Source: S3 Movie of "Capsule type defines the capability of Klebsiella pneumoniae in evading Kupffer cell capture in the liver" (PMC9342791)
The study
The authors inject K. pneumoniae strains with different polysaccharide capsules into the blood of mice, follow where the bacteria go, and image the liver sinusoids of living mice by intravital confocal microscopy.

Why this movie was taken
To examine the role of Kupffer cells (KC, liver-resident macrophages) in handling one strain. Both panels show Clec4f-DTR mice, which express the diphtheria toxin receptor under a KC-specific promoter. Left: no diphtheria toxin (-DT); right: toxin given 24 h before infection to deplete KCs (+DT). Bacteria (green, FITC-labelled) are K2K23: strain ATCC43816 with its capsule genes replaced by those of type K23; "LV" is the authors' low-virulence category. Red: KCs (anti-F4/80 antibody); cyan: liver sinusoidal endothelial cells (LSEC, anti-CD31). Dose 5 × 10^7 CFU, intravenous. Methods give one image every 2 s. Each panel has its own clock, starting at 0 and reading about 1 min 52 s (left) and 1 min 55 s (right) in the last usable frame. Scale bar 10 µm.

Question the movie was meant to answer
How do these bacteria behave in the liver sinusoids of mice with and without toxin treatment, and where are they relative to the labelled cells?

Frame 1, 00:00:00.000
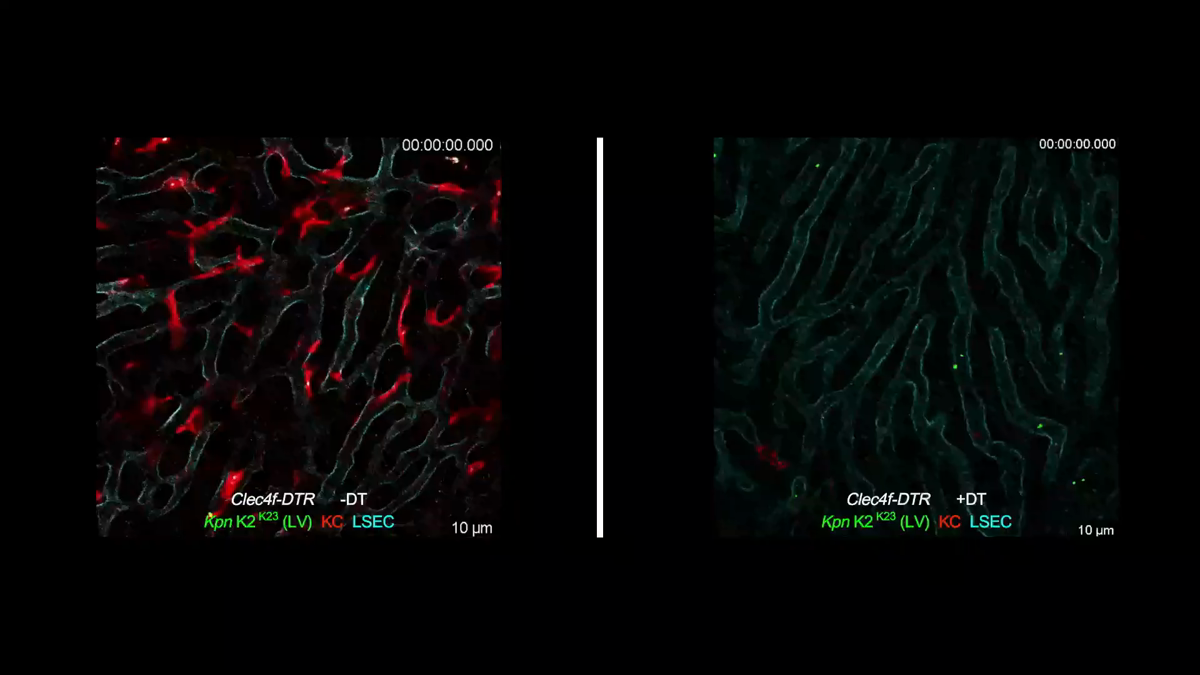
The liver sinusoids are slow, narrow capillaries lined by endothelial cells (CD31), with hepatocyte plates filling the dark spaces between them. Kupffer cells sit inside these vessels and reach into the lumen, so blood passes directly over their surfaces. In other work, they take particles and many bacteria out of flow within minutes through scavenger, complement and lectin-type receptors. A capsule can hide the bacterial surface from those receptors or, depending on its sugars, be recognised itself. Here the strain background is held fixed with a K23 capsule, and removing Kupffer cells asks whether they are needed to stop these bacteria or whether the endothelium can hold them.

Without toxin, branched F4/80-positive Kupffer cells lie along and across many sinusoids, and almost no FITC-labelled bacteria are evident. With toxin, the CD31-outlined network remains continuous and open, but only one weak F4/80 patch is left, perhaps a surviving cell or remnant, so depletion is near complete without obvious vessel collapse. A few bacteria are already present there, several within sinusoids, so that clock probably does not start before they arrive. One frame cannot tell bacteria in transit from bacteria attached to the endothelium, nor show capture; that depends on whether they stay put in later frames.

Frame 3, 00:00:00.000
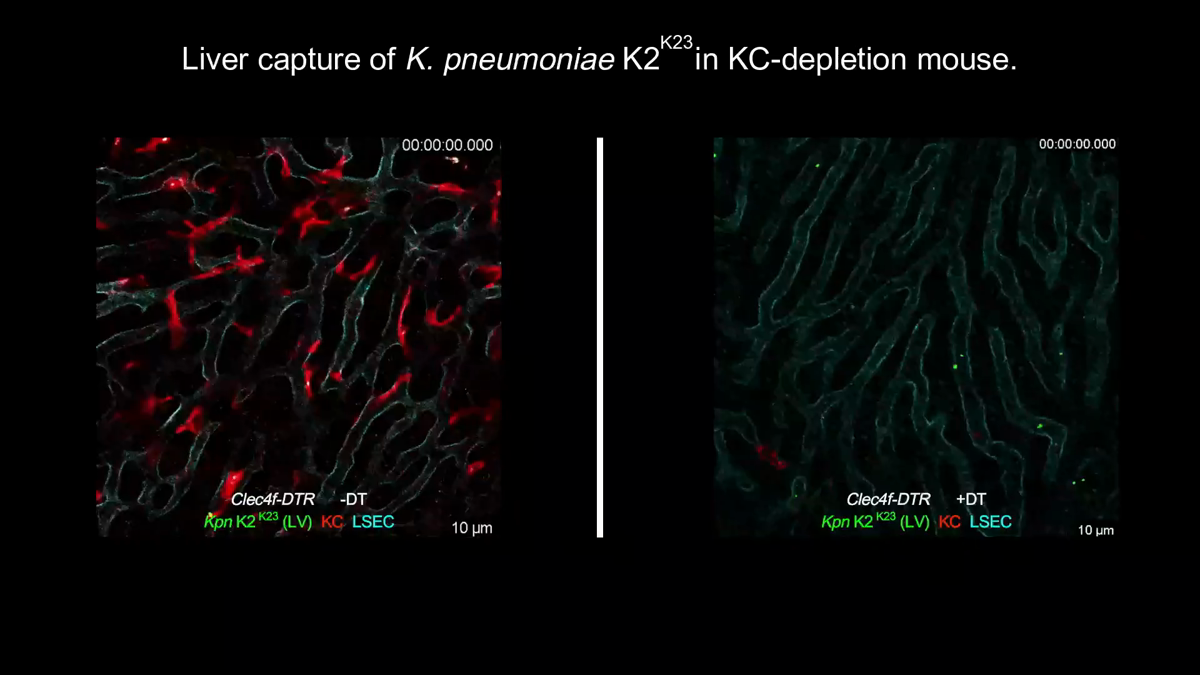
No biological time has passed: both clocks still read zero, and the Kupffer cells, the endothelial network and every bacterium are exactly where they were. The bacteria in the toxin-treated liver are therefore the same ones held on a repeated image, and their staying in place says nothing yet about attachment to the endothelium. In flowing sinusoids a free bacterium would probably shift or leave the field between images 2 s apart, so arrest can only be judged once the clocks advance.

The added title speaks of "liver capture" in the depleted mouse, but that is the authors' framing, and these frames neither support nor weaken it. The baseline remains many Kupffer cells with almost no bacteria without toxin, and a nearly Kupffer-free network with a few bacteria after toxin.

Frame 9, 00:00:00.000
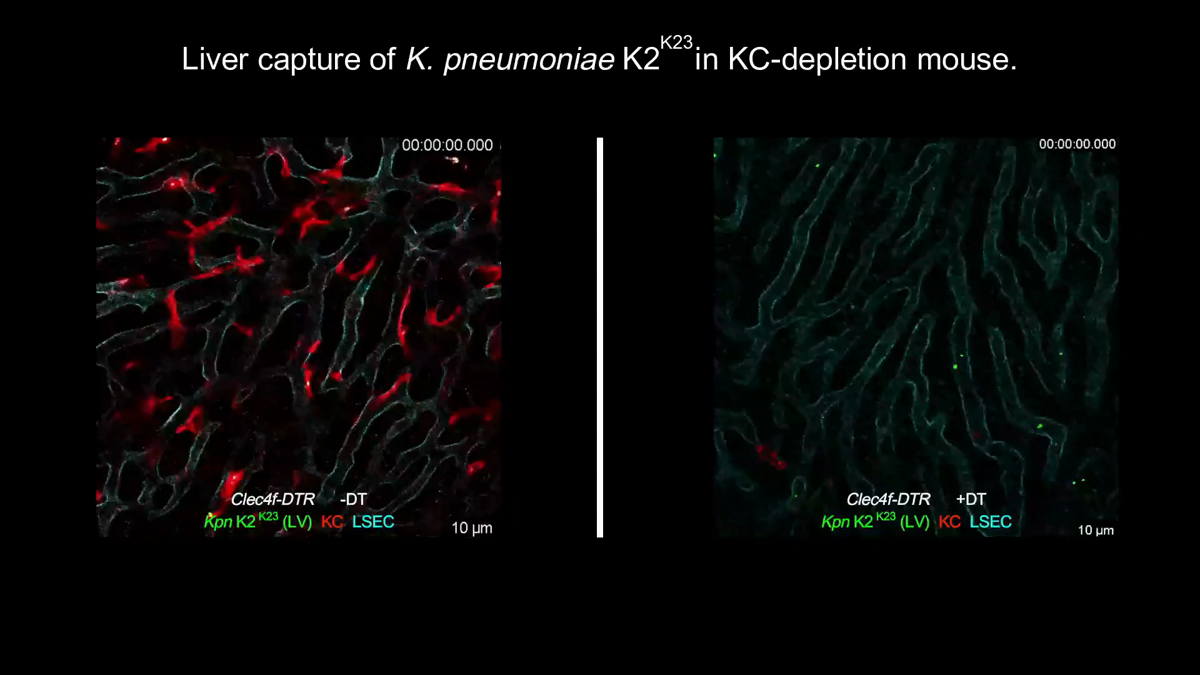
Neither liver has moved on: both clocks still read zero, and the Kupffer cells, endothelium and bacteria are unchanged, so this is the same instant held and still no test of whether the bacteria in the toxin-treated sinusoids are arrested.

The held image does qualify the baseline without toxin. A few F4/80-positive Kupffer cells contain small, pale, bright spots where signals overlap. These could be bacteria already bound or taken up, but autofluorescent lysosomal material, common in these macrophages, or very bright antibody staining would look similar. I would therefore not count them as captured bacteria. If Kupffer cells do take up this strain, new FITC-positive spots should appear on them and stay there once the clock runs.

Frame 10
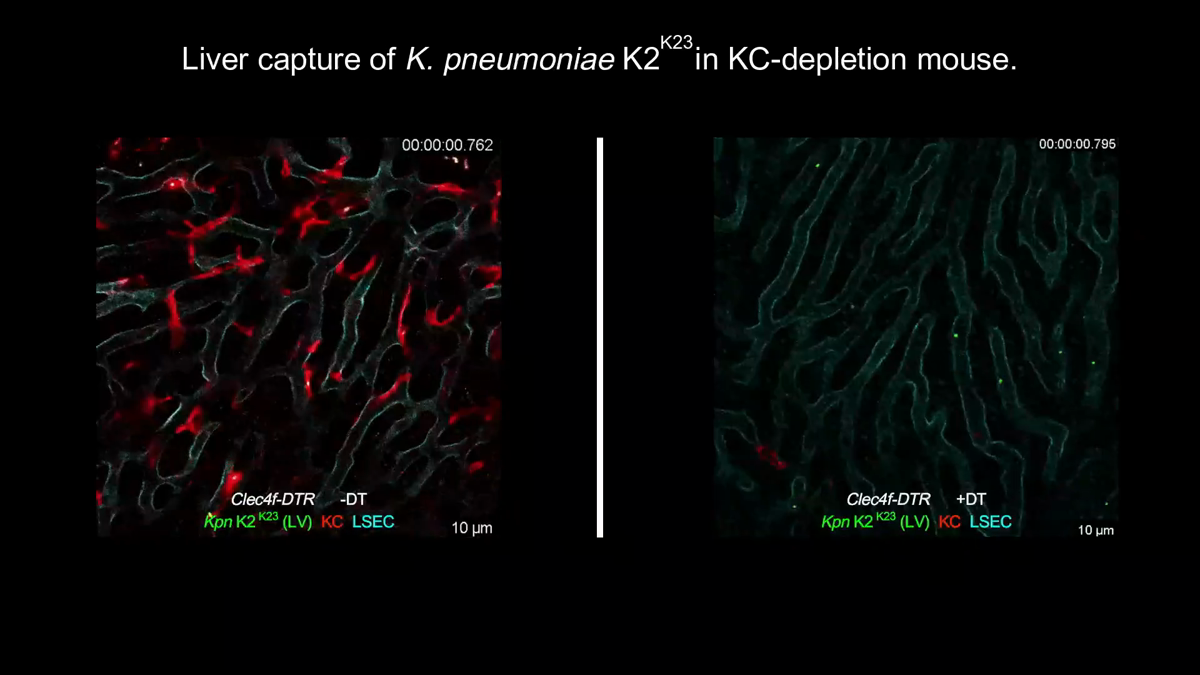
In the toxin-treated liver, most of the visible bacteria are moving with the blood rather than being held by the endothelium. Within about 0.8 s, most FITC spots inside and beside the CD31-outlined sinusoids have gone from their earlier positions and others have appeared elsewhere. Individual bacteria cannot be matched across this gap, so their speed and direction are unknown. Two spots are exceptions: a bright one at the end of an upper sinusoid and a fainter one in a sinusoid toward the field's edge keep their places and may be slowed or attached; later frames must decide. The turnover suggests that these sinusoids are perfused and that their endothelium does not readily stop this strain on contact.

Without toxin, the Kupffer cells keep their shape and positions, and their pale inclusions persist. That fits either retained bacteria or lysosomal autofluorescence, and no new capture is clear. The clocks also correct my earlier 2 s interval: these images are less than 1 s apart.

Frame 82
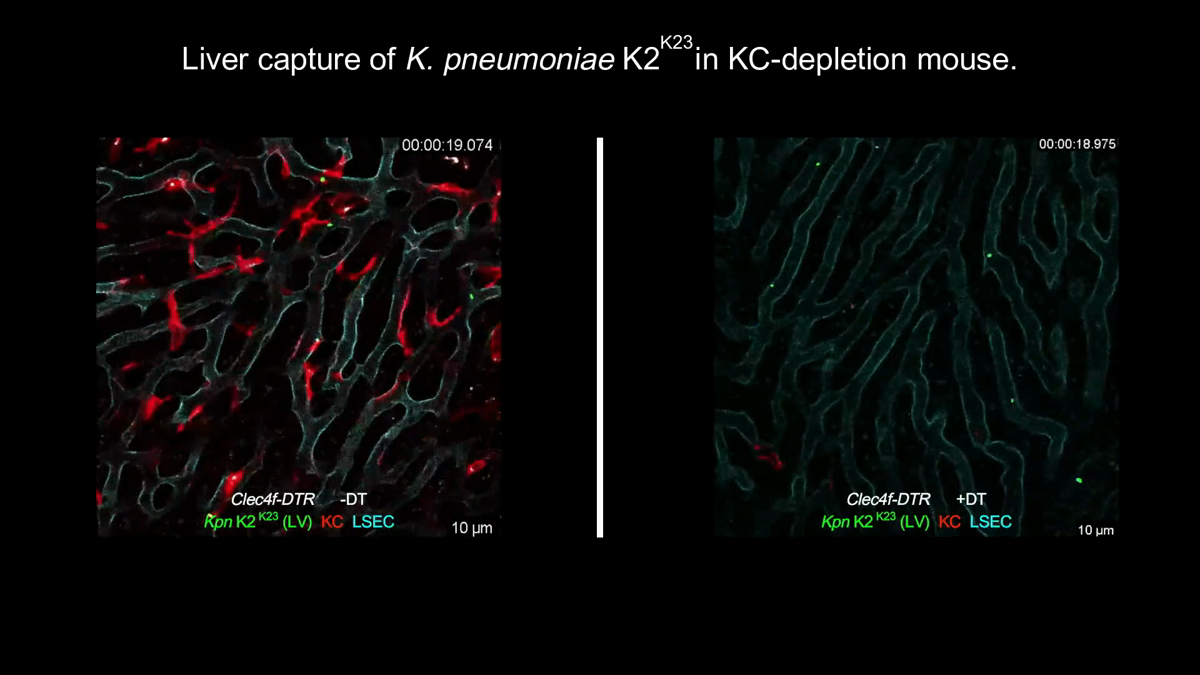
Kupffer cells in the untreated liver are now catching bacteria from the blood. Two FITC-labelled bacteria lie against F4/80-positive cells in the upper sinusoids. One has stayed since about 10 s; the other crept a short way beside its Kupffer cell and stopped at about 13 s. A pale spot has sat at the end of a slender Kupffer cell lower down since about 15 s and is probably a third catch. Such arrest beside the macrophage, probably through receptor binding, meets the test I set earlier, but these images cannot separate binding from engulfment. A fourth bacterium, toward the edge of the field, is not held: it has been creeping along its sinusoid for several seconds, ever more slowly, toward another Kupffer cell. Slow flow in a narrow lumen or weak contact with the vessel wall could explain this.

Without Kupffer cells, bacteria keep arriving, and most change position within less than a second, as expected for cells carried in flow. The bright spot I flagged at the end of an upper sinusoid has kept its place for 19 s whenever that vessel was in focus, so this bacterium is attached or trapped there, with no Kupffer cell beside it. The endothelium, or a stagnant stretch of vessel, may therefore hold an occasional bacterium, but bacteria are not accumulating. The fainter spot near the edge has gone.

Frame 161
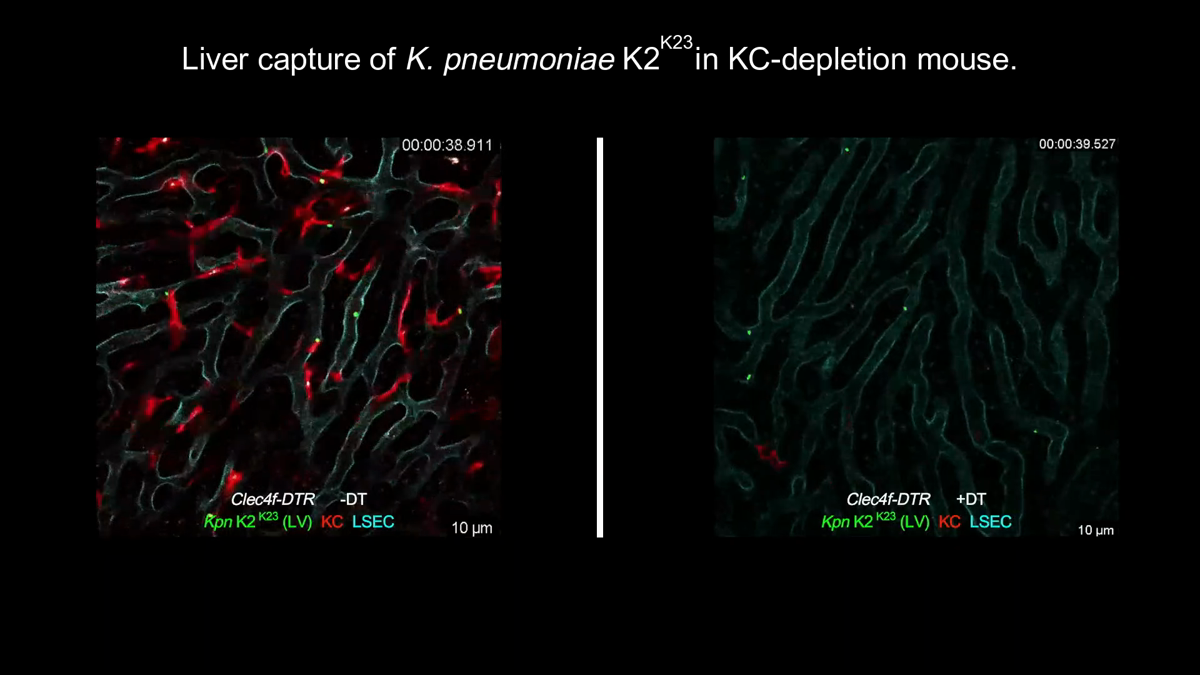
Kupffer cells in the untreated liver are holding their catch and adding to it. The two bacteria against the upper Kupffer cells remain there, consistent with firm capture, and the spot on the slender lower cell now looks clearly bacterial. The bacterium that was creeping near the field's edge reached the tip of a Kupffer cell at about 23 s, stopped, and has stayed for 16 s; this is the clearest capture so far, with slow approach, contact and arrest all visible. A second bacterium that came along the same route slid past that occupied tip between about 27 and 36 s. Another tip gained its bacterium at about 35 s and kept it while others in that part of the field moved on within a second. Spots also sit at the end of an upper arched Kupffer cell and on a cell near the lower edge whenever these are in focus. Contact with a macrophage therefore often, but not always, ends in capture. One bacterium away from Kupffer cells still creeps along a sinusoid, perhaps through slow flow or weak endothelial contact.

Without Kupffer cells, bacteria still pass through open sinusoids, and one can probably be followed in several successive steps, moving faster. The one held in an upper sinusoid stayed until about 22 s, then vanished as the tissue shifted; it did not reappear when the tissue settled, so it was probably released. No bacterium has taken its place.

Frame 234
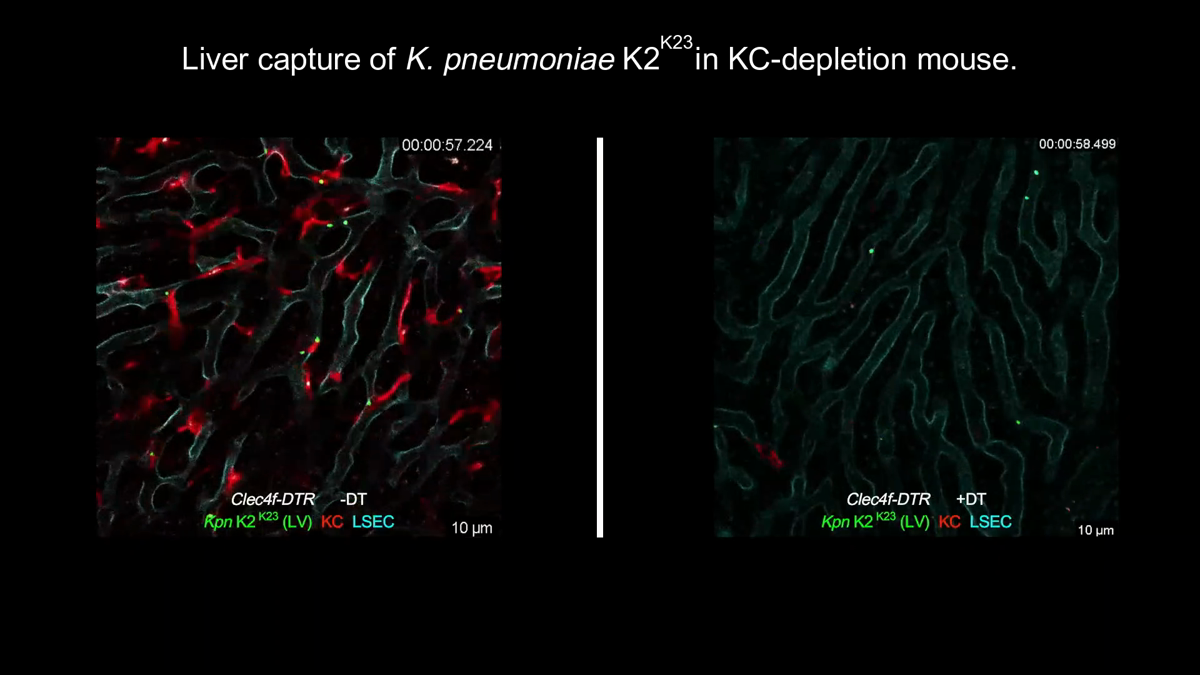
Kupffer cells in the untreated liver keep their catch and gain more. The bacteria at the upper cells have held for over 40 s and those at the two cell tips for about 34 and 22 s, long enough to indicate firm binding. A new one has sat at the end of another F4/80-positive cell since about 44 s; it is probably the bacterium that was creeping down a nearby sinusoid. The spot on the cell near the lower edge, which comes and goes with focus, is still in place. Capture is not assured, however. A bright bacterium or small clump crept along the arched upper cell, overlapped the one already held at its end for one or two seconds, and moved off. Another travels down a sinusoid, reaches the occupied slender cell and slips past with little slowing. Receptor engagement is probably chancy, or the passing bacteria never quite touched the macrophage in depth. Beside one captured bacterium, a newcomer drifts very slowly toward it along the sinusoid, perhaps weakly tethered.

Without Kupffer cells, bacteria still travel: two follow each other along one sinusoid at similar speed, and another advances steadily elsewhere. The bacteria are not building up on the endothelium, so it does not visibly replace Kupffer cell capture.

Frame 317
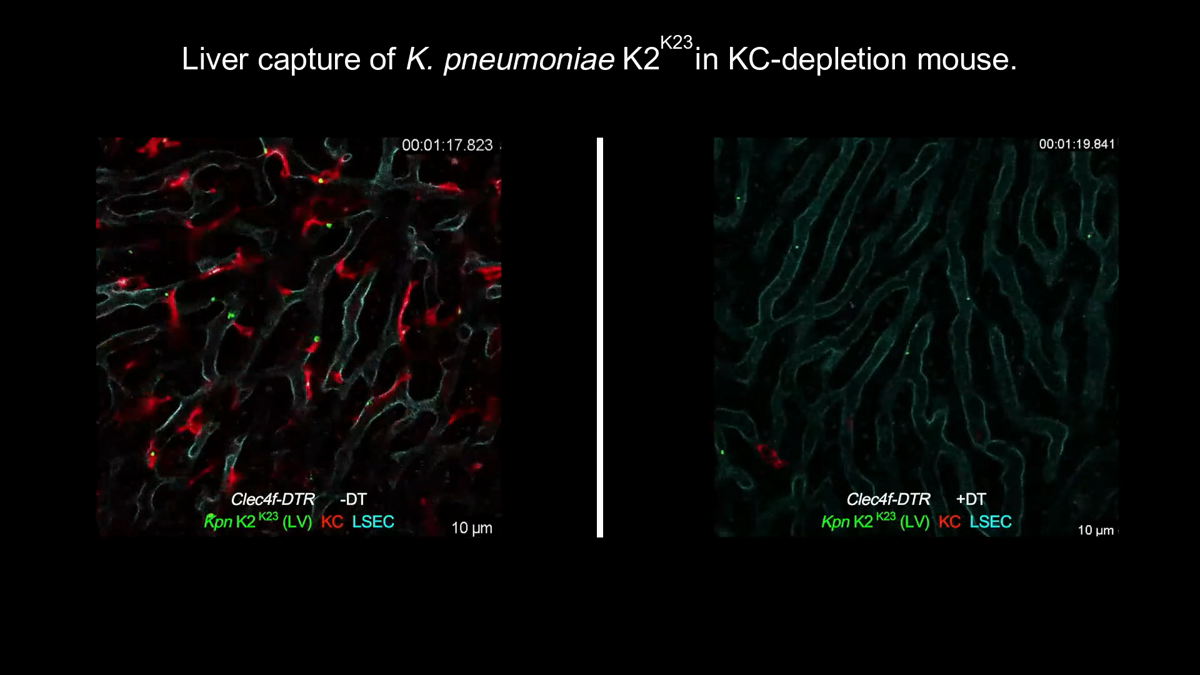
Kupffer cells in the untreated liver hold their bacteria firmly. Those at the upper cells have now stayed for over a minute and those at the two cell tips for about 55 and 43 s, outlasting repeated tissue motion. This favours stable receptor binding or uptake, which this movie cannot separate. The edge-tip bacterium now dims together with its Kupffer cell, so that region is probably leaving focus. The slow drifter reached an upper Kupffer cell, merged with the outline of the bacterium already held there for a few seconds, then crept past and away down the sinusoid; any tether was too weak to hold it. It probably passed the occupied slender cell as well. Another bacterium creeps along a side sinusoid toward a Kupffer cell, still free. A bright cluster has just appeared near a Kupffer cell process, perhaps an aggregate or several bacteria, but one time point cannot show capture.

Without Kupffer cells, every position occupied at 58 s is empty. New bacteria keep changing place, and one can probably be followed along a sinusoid near the field's edge over four images. The endothelium still shows no build-up.

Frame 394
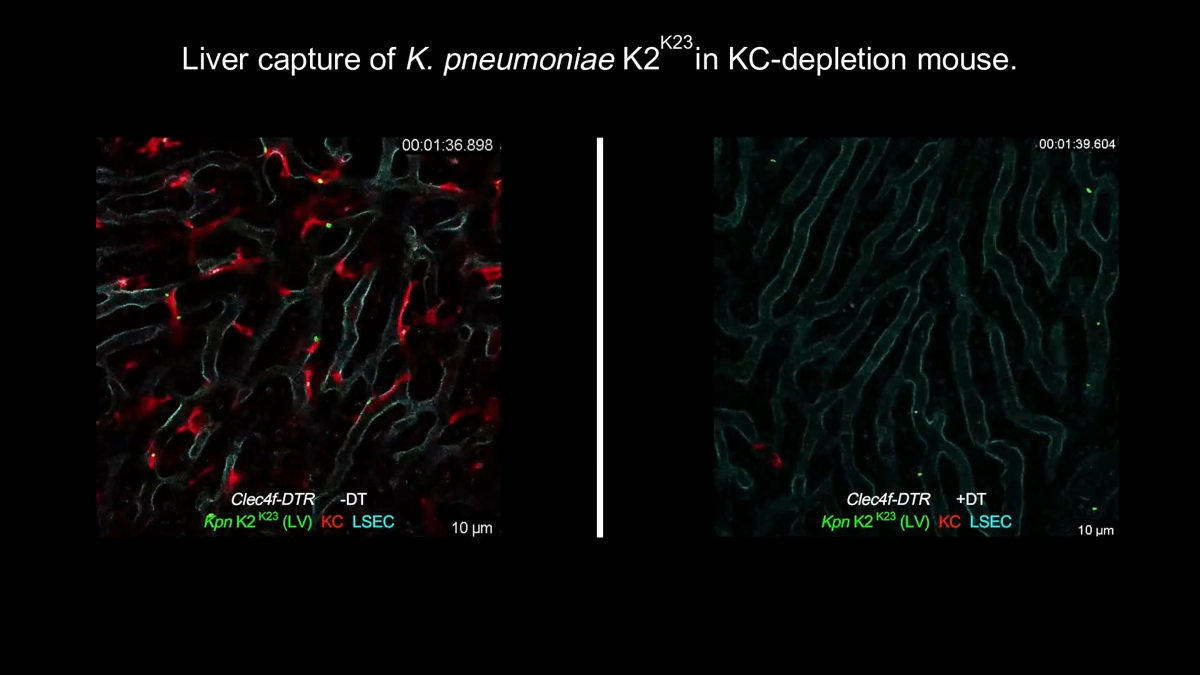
Kupffer cells in the untreated liver are keeping a stable, slowly growing catch. The bacteria at the upper cells have now held for well over 80 s and the one on the slender cell for about 80 s. The latter dims and brightens from image to image as the tissue moves, while keeping its place on the cell, so it is anchored and only passes briefly out of focus. The bacterium at the end of another cell has lasted about 53 s, and the one on the lower-edge cell longer. The newest catch can be traced: the bacterium creeping along a side sinusoid reached the shaft of the Kupffer cell that already held one at its tip, and has stayed there since about 85 s. That cell now carries two steady FITC spots. This is a second case in which a slow approach ends at a macrophage.

The bright cluster I flagged ran on down its sinusoid within about 2 s and was not captured there. Another bacterium appears in one image and is gone in the next, so capture is still selective or chancy.

Without Kupffer cells, the previously occupied positions are empty again. One bacterium probably advances in even steps along a sinusoid near the edge, and the endothelium still shows no build-up. Fresh bacteria keep arriving, so blood-borne bacteria still reach these vessels.

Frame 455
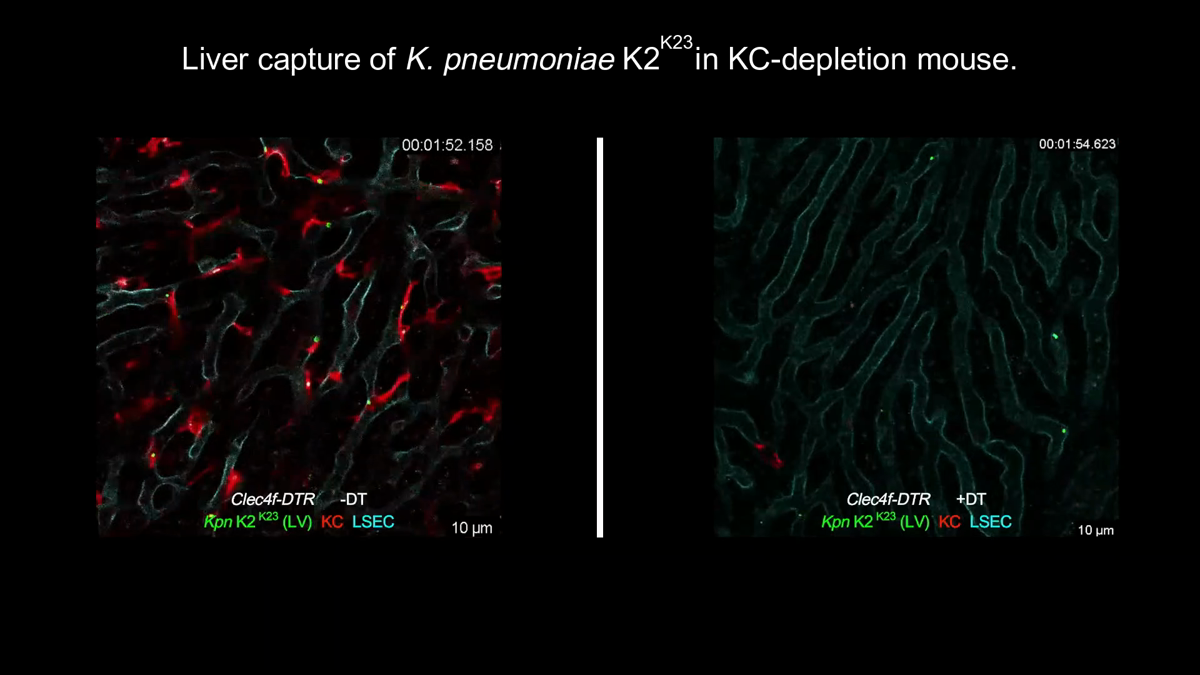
Kupffer cells in the untreated liver end the movie still holding their catch. The two upper bacteria have now stayed for about 100 s, the one on the slender cell for about 97 s, the clearest tip bacterium for about 77 s and the one at another cell's end for about 68 s; the lower-edge and arched cells keep theirs too. The edge-tip bacterium, lost from view with its Kupffer cell, reappears in the same place at about 101 and 109 s when tissue motion brings both back into focus, which supports anchorage. A spot on the long slender cell appeared just after the last note and has stayed for about 14 s, so it is probably a new catch. The lower of the two spots on the doubly occupied cell was bright at 109 s and has since faded along with its part of the cell, so release is not shown.

Without Kupffer cells, no previously occupied position remains occupied. Bacteria keep moving; even the bright bacterium or pair near the edge advances at each of the last three distinct images, though it slows. Apart from the one bacterium held for the first 22 s, the endothelium shows no lasting arrest and no build-up over nearly two minutes. In these fields, lasting and accumulating arrest therefore goes with the presence of Kupffer cells, probably through receptors that recognise this strain's surface or host proteins bound to it; the movie does not identify the receptor or separate binding from uptake.

